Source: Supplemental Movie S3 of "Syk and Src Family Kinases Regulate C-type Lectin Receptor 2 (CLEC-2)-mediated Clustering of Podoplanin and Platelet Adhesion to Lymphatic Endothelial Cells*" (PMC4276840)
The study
The authors examine how the platelet receptor CLEC-2 interacts with its ligand Podoplanin, found on lymphatic endothelial cells, and what Src family and Syk kinases do in this. They use mouse platelets, cell lines and glass-supported lipid bilayers carrying laterally mobile binding partners.

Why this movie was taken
To follow CLEC-2 itself over time in a living cell. A DT40 chicken B cell expresses mouse CLEC-2 fused to GFP (AcGFP). It contacts a bilayer carrying 17D9, an activating antibody against CLEC-2. Imaging is TIRF at 37 °C, which shows only fluorescence close to the bilayer. Single panel, greyscale; brighter means more CLEC-2-GFP signal near the contact surface. The cell outline is not marked. The printed clock runs from 00:05 to 10:00, read as min:s, about 5 s per frame. No scale bar is visible in the frames shown.

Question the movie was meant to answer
How is CLEC-2 distributed at the contact surface after it engages the antibody, and does this distribution change over time?

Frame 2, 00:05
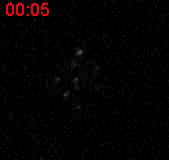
The DT40 B cell has just begun to touch the bilayer, and its CLEC-2 is detectable at only a few separate places. CLEC-2 is a transmembrane receptor whose short cytoplasmic tail carries a single YxxL motif (a hemITAM). From other work, once this tyrosine is phosphorylated, Syk binds through its paired SH2 domains, probably bridging two receptors, so bringing receptors together matters for signalling. In platelets the natural ligand is Podoplanin; here the 17D9 antibody replaces it and, being bivalent, can crosslink CLEC-2. Because the antibody can drift in the fluid bilayer, bound receptors should be free to move with it, gather into clusters or be carried across the contact. The movie asks which of these happens.

At 00:05 the CLEC-2-GFP forms roughly half a dozen dim, unequal spots, scattered with no central accumulation and no continuous footprint. These are probably the first membrane protrusions to reach the antibody, with receptor starting to be trapped at their tips. Small clusters that existed before contact would look similar. The dark areas between spots need not lack CLEC-2, since TIRF misses membrane still held away from the bilayer. Kinase activity is not reported here, so whether these spots are signalling cannot be judged.

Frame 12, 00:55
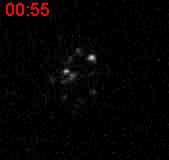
CLEC-2 is now collecting into fewer, stronger clusters that move across the contact, as expected if receptors held by mobile 17D9 collide and stay together. One cluster near the contact's edge was faint at 00:15, looked like two touching spots at 00:30 and was a single compact spot midway between them by 00:40; it is now the brightest. That suggests fusion, though at 5 s sampling one elongated cluster rounding up is also possible. Between 00:45 and 00:50 it stepped inward while the brightest cluster nearer the middle stayed put, so the whole cell was not drifting. Nearer the middle, two clusters brightened and drew together until they nearly touch, while several dim spots persist around them.

Merging cannot explain all the brightening: the edge cluster gained about half again in signal from 00:40 to 00:45 with no visible partner. Fresh receptor captured as more membrane reaches the bilayer, or closer apposition, probably added to it. The occupied area has hardly widened, so the cell seems to be concentrating CLEC-2 at existing contacts more than spreading. Whether the motion is diffusion or actin-driven transport cannot be told from one step, and no single central cluster has formed.

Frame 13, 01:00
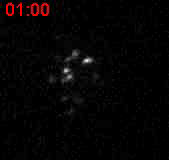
The CLEC-2 clusters stay mobile, and the brightest one has stepped inward again, after pausing since its first inward step at 00:50, stretching roughly along its path. The dimmer cluster beside it also shifted inward and brightened slightly. The brighter of the two central clusters hardly moved, so this is not simply the whole cell or stage drifting. The stretching could mean the cluster is pulled or made of loosely joined subclusters, though motion during the exposure would look similar.

Near the middle, the second cluster has tightened from a diffuse streak into a more compact spot, but the pair remains separate. Receptor held by 17D9 is therefore condensing locally without fusing every time clusters come close. A faint arc of CLEC-2 now links the upper clusters, perhaps a membrane ridge reaching the bilayer, while one dim outlying spot has faded, probably through lost contact or receptor moving away. Two inward steps in the same direction fit actin-driven transport but do not exclude diffusion.

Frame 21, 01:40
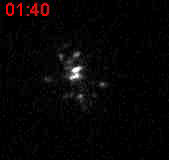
CLEC-2 is now being gathered into one central accumulation. The bright cluster from the contact's edge kept moving inward in successive steps and reached the central pair by about 01:15. By 01:20 a dimmer part trailed behind it, and by 01:25 four separate clusters stood close together. This apparent split supports the earlier idea of loosely joined subclusters, though a newly captured cluster could look the same. The four then closed up, and by 01:40 they form two elongated, much brighter bodies almost in contact.

Sustained inward travel makes undirected diffusion less likely. In B cells, antigen-receptor microclusters are carried inward by actin flow and dynein, and a similar pull probably acts here on CLEC-2 bound to mobile 17D9. The central pair shifted toward the newcomer too, so the clusters converge. Fresh capture or closer membrane apposition may add to the brightening. Meanwhile, a spot has brightened farther out on the margin, probably where new membrane has reached the antibody, so the contact may be widening while its centre fills.

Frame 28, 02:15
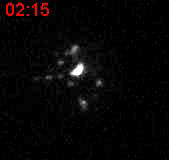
CLEC-2 has now condensed into a single dominant central accumulation, so the 17D9-engaged receptor is coalescing as well as converging. The two central bodies rearranged by 01:50 into a large cluster with a smaller lobe, which stayed distinguishable until 02:05, merged by 02:10 and became one crescent-shaped mass by 02:15. A dim neighbouring cluster also lost its separate outline, probably joining the mass. Bivalent antibody may help hold this receptor together, but the signal is too bright to show whether subclusters persist inside.

CLEC-2 outside the centre behaves differently. Small clusters now surround the mass, including a radial row on one side, probably receptor captured along a thin protrusion or membrane fold. The cluster on one flank edged inward, yet the one at the opposite end from the upper group moved outward. Any inward transport is therefore not uniform; the outward-moving cluster may be riding on spreading membrane. These dispersed sites suggest that the contact is widening and still capturing receptor while its centre consolidates.

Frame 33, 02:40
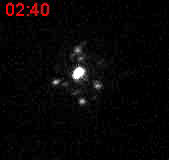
The central CLEC-2 mass is growing by taking in peripheral clusters. A cluster beside it moved inward after 02:20, touched the mass at 02:25 and was no longer separate at 02:30, when the mass had become broader. Its rounding from a crescent to a compact oval suggests that receptor bound to mobile 17D9 can still rearrange inside it, though saturation hides its internal structure.

Receptor is condensing farther out too. The outer two clusters of the radial row closed up, apparently fused by 02:30 into one brighter spot, and ended nearer the centre. The cluster at the opposite end from the upper group lost its outward tail and became compact. Retracting protrusions or actin flow could explain both. Inward movement remains uneven: that cluster and the one on the other flank barely moved, perhaps held by local adhesion or weaker coupling to actin.

The CLEC-2-occupied area has narrowed, so the widening suggested at 02:15 was not sustained, although the cell's full footprint remains unseen.

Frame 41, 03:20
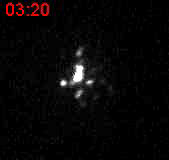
The DT40 cell is now drawing CLEC-2 inward from several sides at once, which fits shared centripetal transport, probably actin flow, better than independent diffusion or cell drift. Both flanking clusters end closer to the central mass. One brightened and rounded despite a brief outward step, perhaps by taking up a dim neighbour. The other also moved in, so the anchoring proposed at 02:40 was at most temporary.

The cluster opposite the upper group broadened by 02:55 and became two spots by 03:00. The inner one then strengthened while the outer faded to a remnant, suggesting that receptor was passed inward, although the outer membrane may instead have lifted off the bilayer.

The central mass lengthened toward the upper group as the nearest dim cluster there disappeared, a likely merger. It shortened by 03:15, then became elongated and lobed again, so the coalesced CLEC-2 remains deformable. The upper outer cluster moved only slightly inward, so collection remains uneven.

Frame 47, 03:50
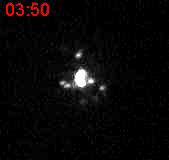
The DT40 cell delivers another peripheral CLEC-2 cluster to the central accumulation. The cluster opposite the upper group tightened by 03:25 and appeared as two dimmer spots at 03:30. By 03:35 it was a single spot touching the mass, then a lobe of it at 03:40, and by 03:45 it could no longer be distinguished. The mass is now broader, so it probably took up this receptor, although saturation prevents measuring the gain.

Clusters can also separate: the bright flanking cluster became two adjacent spots by 03:30 and stayed paired, hardly advancing. This suggests that 17D9-bound receptor forms loosely joined subclusters, which uneven actin forces may pull apart.

Capture continues at the margin too. A faint outlying spot brightened by 03:35, then moved steadily inward, as directed transport would predict; newly apposed membrane could explain its appearance. The upper cluster condensed from a streak into a compact spot but advanced little, so collection still varies around the contact.

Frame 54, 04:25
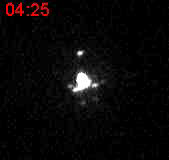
The DT40 cell delivers CLEC-2 to the centre from both flanks, and the routes differ. On one flank, the cluster beside the mass touched it at 03:55, became a lobe by 04:00 and was no longer separate by 04:20. The outlying spot followed it inward and now sits next to the mass, brighter than at 04:00. Successive arrivals along one path favour directed transport, probably actin-driven.

On the other flank, the paired spots parted. The inner one became linked to the mass by a CLEC-2 bridge by 04:00 and now forms the tip of a tapered arm; the outer one dimmed but trailed inward. This strengthens the idea of loosely joined subclusters. The bridge may be receptor drawn along a membrane fold, or a stretched part of the mass.

The upper cluster instead moved slightly outward by about 04:05 and then stayed there while the mass retreated from it, widening the gap by about a quarter. It showed no lasting gain in signal, so the cell is not visibly adding receptor there. It is probably poorly coupled to inward flow or riding on protruding membrane. Faint patches opposite it barely moved.

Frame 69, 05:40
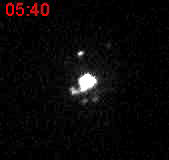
The DT40 cell keeps feeding CLEC-2 into the central mass from one flank, while delivery from the opposite flank has stalled. On the active side, the adjacent cluster blended into the mass at 04:40, stood out again as a knob at 04:50, then dimmed and was lost into it by 05:15. Contact therefore need not mean immediate fusion. A fainter cluster followed the same path, reached the mass by 05:30 and is now gone, probably absorbed, though dimming or lift-off could look the same.

On the other flank, the arm thinned and dimmed as the outer spot joined its tip. That tip stayed outside as the mass shifted away, so the delivery described at 04:25 was incomplete; local adhesion may hold it. The mass rounded up, then broadened toward the feeding side.

The upper cluster and the faint patches opposite barely moved, so this is not stage drift. It fits uneven actin pulling, with some 17D9-bound CLEC-2 poorly coupled to it.

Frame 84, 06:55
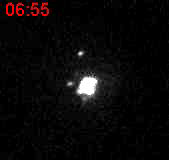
The DT40 cell finally draws most of the stalled arm into the central CLEC-2 mass, so the hold-up noted at 05:40 was temporary for much of that receptor. The arm shortened by 06:05, and the mass then opened on the side away from the upper cluster: by 06:20 a bright lobe and a streak from the arm stood partly apart from it, and they had linked into a lobed band by 06:30. By 06:55 this band had been folded into one broad, compact body. The mass therefore probably holds loosely joined subclusters that can shift and re-fuse, though newly captured receptor could also have formed the lobe.

A small cluster now sits alone beyond the arm's former site, probably its tip broken off and carried outward. Of the two faint patches, one disappeared near the lobe, by merger or lift-off, and the other now lies beside the mass. The upper cluster stayed put, so collection remains uneven.

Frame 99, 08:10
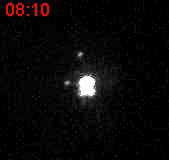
The DT40 cell has largely finished gathering CLEC-2, and its central accumulation now mostly reshapes in place. The mass rounded up by 07:20, then became uneven on the side away from the upper cluster. It bulged toward the faint patch there at 07:25 and had drawn that edge in by 07:35. A small knob stood out again from 07:40 and was a lobe of the mass by 08:00; by 08:10 the mass was narrower, longer and slightly waisted. The bulge and knob may be receptor from the faint patch or a subcluster displaced from the mass. A dim patch remains there, so any uptake of it was incomplete. The 17D9-bound receptor thus stays deformable, probably under continuing cortical forces.

Few clusters remain to be collected, which probably explains the slowdown, although weaker actin flow is possible. The small flank cluster crept slightly outward and the upper cluster hardly moved, so both escape inward transport, perhaps through local adhesion or poor actin coupling. The upper cluster dimmed by about a fifth from 07:20 while the flank cluster kept its signal, so the cause is local: slight membrane lift-off or some loss of receptor, rather than bleaching across the contact.

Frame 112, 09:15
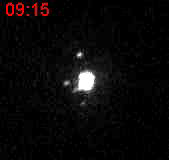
The DT40 cell is now moving its central CLEC-2 mass as a unit rather than adding to it. From about 08:15 the mass crept toward the upper cluster, losing its waist by about 08:40 and covering roughly a quarter of its own length by 09:05, where it nearly stopped, compact. Its leading and trailing edges both moved, so this was not only a change of shape. The upper, flank and dim opposite clusters stayed almost in place, so this is not stage drift: the gap to the upper cluster closed because the mass moved. The cell's pulling centre has probably shifted, through changed actin flow or cell repositioning.

As the mass moved, a faint CLEC-2 smear appeared at its trailing corner by 08:55 and became a tapered arm by 09:15. This may be receptor stretched out or left along a membrane fold, although fresh capture there is possible. The dim patch sharpened into a small separate spot and was left behind, which argues against its uptake.

The upper cluster regained from 08:40 the brightness it had before 07:20, probably because its membrane came closer to the bilayer again, so its earlier dimming need not mean receptor was lost. It still escaped collection.

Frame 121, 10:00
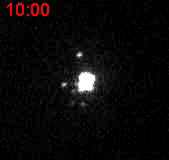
The DT40 cell now holds its CLEC-2 in a stable central accumulation. The mass stopped advancing toward the upper cluster and kept nearly the same position and extent while its outline flexed, so the earlier shift was transient. Saturation would hide modest gains or losses inside.

The trailing arm did not simply retract: it was short at 09:20, drawn out again by 09:25 and still tapered at 09:35, then shrank to a faint knob that looks like a separate dim spot by 10:00. The receptor at that corner is therefore still being pulled about, probably by cortical forces or a moving membrane fold. From 09:45 another faint spot came and went beside the opposite spot. Both could be receptor left behind or shed from the arm, or newly apposed membrane. The flank cluster slid sideways, then stepped outward after 09:50, as a mobile cluster escaping inward transport would; the upper cluster stayed put.

Over ten minutes, 17D9-engaged CLEC-2 went from scattered spots to one dominant central cluster, mainly by inward movement and merging. Actin-driven transport remains the likely cause, but it was not tested here, nor was signalling.

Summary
CLEC-2 signals through a hemITAM, and other work indicates that Syk bridges two phosphorylated receptors [PMC10082178], so receptor proximity matters. Here mobile, bivalent 17D9 engages CLEC-2 on a DT40 B cell and leaves it free to move and cluster. At 00:05 CLEC-2 formed about half a dozen dim, scattered spots, probably where the first membrane reached the bilayer. By 00:55 these had become fewer, brighter clusters. From 00:50 one edge cluster travelled inward in steps, and by 01:40 two bright bodies lay almost in contact; they formed one central mass by 02:15. Between 02:20 and about 06:55 the cell fed peripheral clusters into it, unevenly: one flank delivered repeatedly, while an arm on the other stalled before mostly joining. After about 07:20 the mass mainly reshaped, then shifted as a unit from about 08:15 to 09:05. At 10:00 it was stable, with a few outlying clusters left. Actin-driven transport probably did the gathering, but this was not tested.

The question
The movie answers the question clearly for distribution, in this one cell. Engaged CLEC-2 does not stay uniform or fixed: it begins as scattered spots (00:05), converges (01:40), coalesces (02:15) and is held mostly in one central accumulation (03:50, 06:55, 10:00), with a minority left outside. Inward movement and merging are visible, for example at 03:30–03:45. The movie answers only partly how much receptor accumulates, because the centre saturates, and fresh capture or closer membrane apposition also raises the TIRF signal. It does not show the force, the role of Src family or Syk kinases, or whether 17D9 moves with CLEC-2. No non-binding bilayer control is shown here. The same paper's two companion movies show the ligand side: fluorescent Podoplanin in the bilayer goes from scattered spots to one central mass under single cells, probably platelets, in about two to three minutes. It also gathers, more slowly, with PRT (probably a Syk inhibitor) and with Syk R41A. Gathering may therefore not need full Syk function, though these are single cells and a different ligand.

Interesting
1. Some CLEC-2 escapes collection. The upper cluster hardly moved from about 04:05 to 10:00, and dimmed and recovered on the way (07:20–08:40) without leaving; its identity before about 03:45 is less certain. Local adhesion or weak actin coupling could hold it. Confidence: high for persistence, low for cause. Test: image F-actin with CLEC-2 and add latrunculin.

2. Contact between clusters does not guarantee fusion. A flank cluster split by 03:30, a knob reappeared at 04:50, and the mass opened and refolded between 06:20 and 06:55. CLEC-2 may form loosely crosslinked subclusters. Confidence: moderate, given 5 s sampling and saturation. Test: faster unsaturated imaging, photoconvertible CLEC-2, and Fab instead of bivalent 17D9.

3. The mature mass moved as a unit around 08:15–09:05, by about a quarter of its length, and trailed a tapered arm, while outlying clusters stayed almost in place. The pulling centre may have shifted with the cell's polarity. Confidence: high for movement, low for cause. Test: track the centrosome and cell outline, and inhibit dynein or myosin II separately.

